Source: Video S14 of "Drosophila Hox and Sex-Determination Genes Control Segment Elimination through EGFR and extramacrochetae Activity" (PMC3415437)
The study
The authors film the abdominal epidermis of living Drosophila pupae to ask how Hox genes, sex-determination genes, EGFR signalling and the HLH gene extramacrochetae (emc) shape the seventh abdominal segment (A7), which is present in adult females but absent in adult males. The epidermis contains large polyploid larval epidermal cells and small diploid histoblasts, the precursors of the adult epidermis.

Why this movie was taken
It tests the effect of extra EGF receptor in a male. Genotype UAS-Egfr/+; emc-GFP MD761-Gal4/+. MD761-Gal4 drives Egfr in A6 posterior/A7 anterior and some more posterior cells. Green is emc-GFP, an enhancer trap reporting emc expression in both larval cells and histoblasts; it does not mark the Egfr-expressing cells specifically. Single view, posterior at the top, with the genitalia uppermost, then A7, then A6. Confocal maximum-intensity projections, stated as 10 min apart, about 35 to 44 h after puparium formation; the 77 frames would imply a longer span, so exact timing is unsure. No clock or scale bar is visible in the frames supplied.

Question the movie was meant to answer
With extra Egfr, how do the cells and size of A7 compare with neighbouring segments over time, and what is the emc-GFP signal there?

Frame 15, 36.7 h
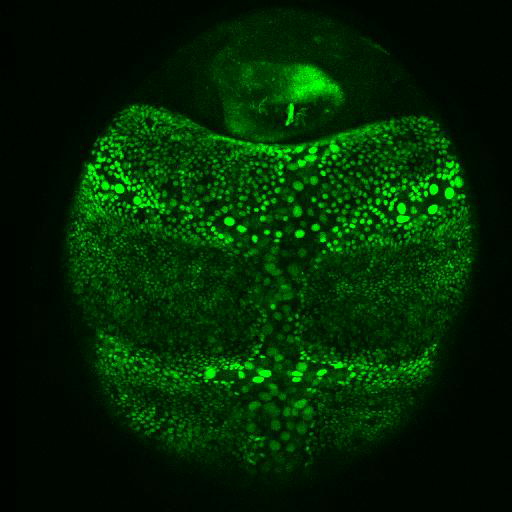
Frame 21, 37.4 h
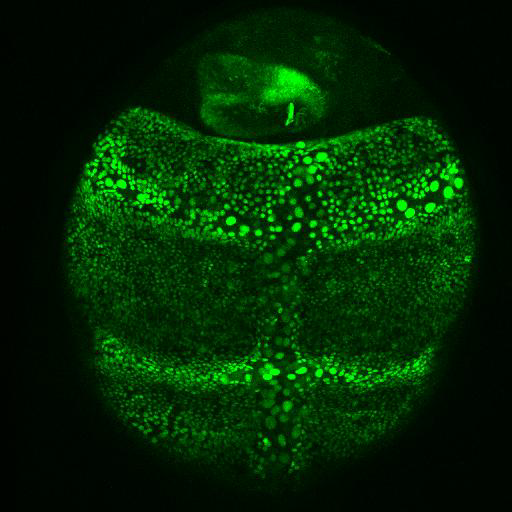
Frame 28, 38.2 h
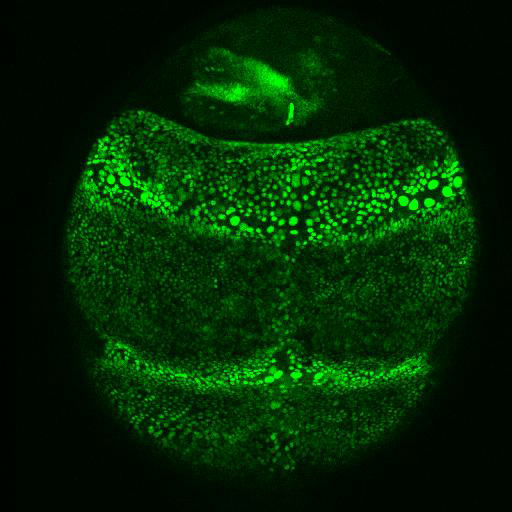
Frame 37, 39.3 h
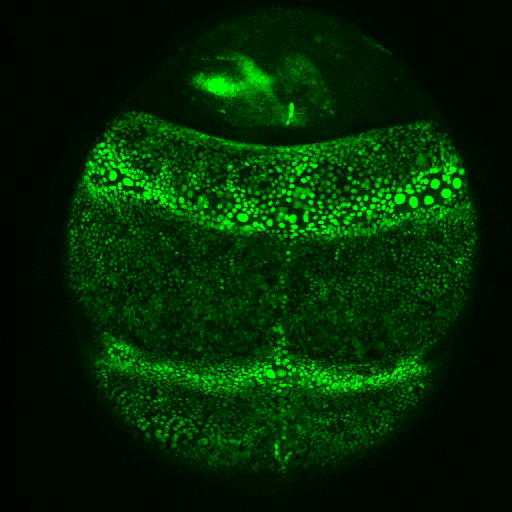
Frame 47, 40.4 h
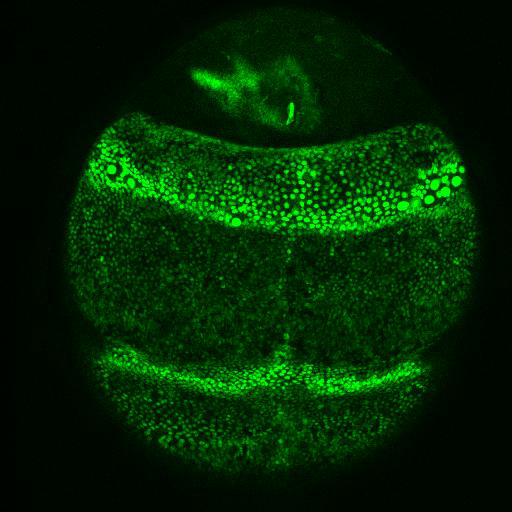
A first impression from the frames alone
A one-sided patch of A7 histoblasts becomes small and dense within about an hour. Seen: around 38.3 h this area holds fairly large, spaced nuclei. By about 39.0-39.3 h it is a compact patch of smaller, closely packed bright nuclei, which persists to 44.0 h while the midline and opposite side keep large, spaced nuclei. Inference: this could be a local, late, near-synchronous round of division, plausible because EGFR signalling promotes histoblast G2-to-M entry in other work. Crowding as nearby larval cells leave, or a focus change, could give the same picture. No mitotic figures are resolved.

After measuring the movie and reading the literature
Crowding, not division, makes a dense nuclear patch
In one male fly pupa with extra EGF receptor, a patch of about 11 future skin cells beside the border of a disappearing segment shrank by about a third in an hour while its number of nuclei stayed the same, so the cells were most likely packed closer rather than dividing together.

What could not be tested comes first: there are no z-slices, no cell-cycle marker, no known mitosis for calibration and no second animal of this genotype with this marker. Everything below concerns one patch in one pupa.

The male seventh abdominal segment is being dismantled during this movie. Larval cells leave, the segment narrows, and the remaining histoblasts lie between the A6 border and the genitalia. The first reader saw one group, left of the midline above a long-lived larval nucleus, turn small and dense in about an hour, and suggested a synchronous division.

The density rise is real. Border-following windows at this place gain 58-68% in nuclear count between frames 29-32 and 37-40, more than the other 12 positions, which range from -8% to +41%. The rise does not depend on detection threshold. It is narrower than described: both sides become denser through the whole movie, and the right side was denser before the left caught up. A shrinking of individual nuclei is not shown. Frame 31 duplicates frame 30 and there is no brightness jump.

The division reading is not supported. I carried a ring of tissue forward with optical flow. It lost 32-37% of its area by frames 36-38, with 11 nuclei at frame 29, 12 at 36 and 11 at 38, 40 and 44. The mirror ring lost about 8% by frame 38, holding 9-10. Linking nuclei backwards from frame 36 to 29 left 2 of 17 unmatched. When I painted six to eight divisions into the images, the mean rose to 5.0-5.2, so a round involving most of the patch should have shown.

Some results go against a simple compaction story. The flow ring relaxes somewhat at frame 40. A polygon of hand-seeded nuclei shrank by 36% and then recovered fully, with 14 nuclei instead of 11; one of its corner tracks had failed by then, yet it leaves room for a few divisions or insertions. The painted control shows the linker misses one to three divisions.

What squeezes the patch is untested. Larval-cell exit and inflow from behind are plausible and were seen only by eye; the strip narrows too little in these frames to explain it alone.

The source paper describes a larger A7 with more histoblasts here, and shows only whole-animal stills. The nearest opened study finds histoblasts leaving the cycle by about 28 h in wild type. This is an ordinary local crowding event, scored low.

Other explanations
Near-synchronous division of most of the patch: about 0.05. For: window count +58 to +68%; EGFR promotes histoblast G2/M (PMC2672598). Against: ring holds 11, 12, 11, 11, 11 nuclei; back-tracking 36 to 29 leaves 2 of 17 unmatched, against a mean 5.0-5.2 when 6-8 divisions were painted in.
A few scattered divisions added to crowding: about 0.3 as a contribution (overlaps the main account), not excluded. Three painted divisions raise unmatched nuclei only from 2.0 to 3.7, so the test is blind to 1-3 divisions; back-tracking from frame 40 leaves 5 of 17 unmatched in the patch and 3 of 14 in the mirror; polygon 11 to 14.
Focus, projection or brightening as main cause: about 0.12. For: maximum projection only; some nuclei brighten (G contrast 121 to 202). Against: threshold-independent rise, no global step.
Standing left-right difference or tilt: likely contributor to the late look; left posterior box 22 vs right 13 nuclei already at frame 19.

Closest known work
Nearest opened: PMC8967408. Same tissue, live tracked divisions; wild-type anterior nests stop dividing abruptly at about 24-28 h without consistent spatial pattern. Differs: no Egfr gain, not male A7, no report of this patch.
PMC2672598 (opened): EGFR needed for G2/M in stage 2, divisions stochastic; earlier stage, loss of function.
PMC3415437 (source, opened).
PMC3314956 and PMC11472926 (not opened, abstracts only): larval-cell migration, constriction and removal during replacement.
Left as new: only a local measurement of compaction in one patch of one pupa, an ordinary event in this tissue replacement.

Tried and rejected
Fixed-box counts as a division test: tissue moves through the box. Nuclear width: too noisy. Hand-seeded polygon: corners dominate the count and it relaxes by frame 40; replaced by flow rings with mirror control. First back-tracking counted saturated larval nuclei several times; masked in checks. My earlier statement that unmatched nuclei are no commoner in the patch than elsewhere left out two windows that matched worse (left 7/12, midline 5/8); they show the linker fails in poor regions. Midline flow ring loses both area (491 to 149-182) and nuclei (6 to 1) by frame 44. Ring counts at the left and r320 windows fell to 6-7 by frame 44, so count constancy is not universal. A check returned no output and was repeated as a check. Not possible: z-slices, known mitoses as positive control, cell-cycle marker, second animal.

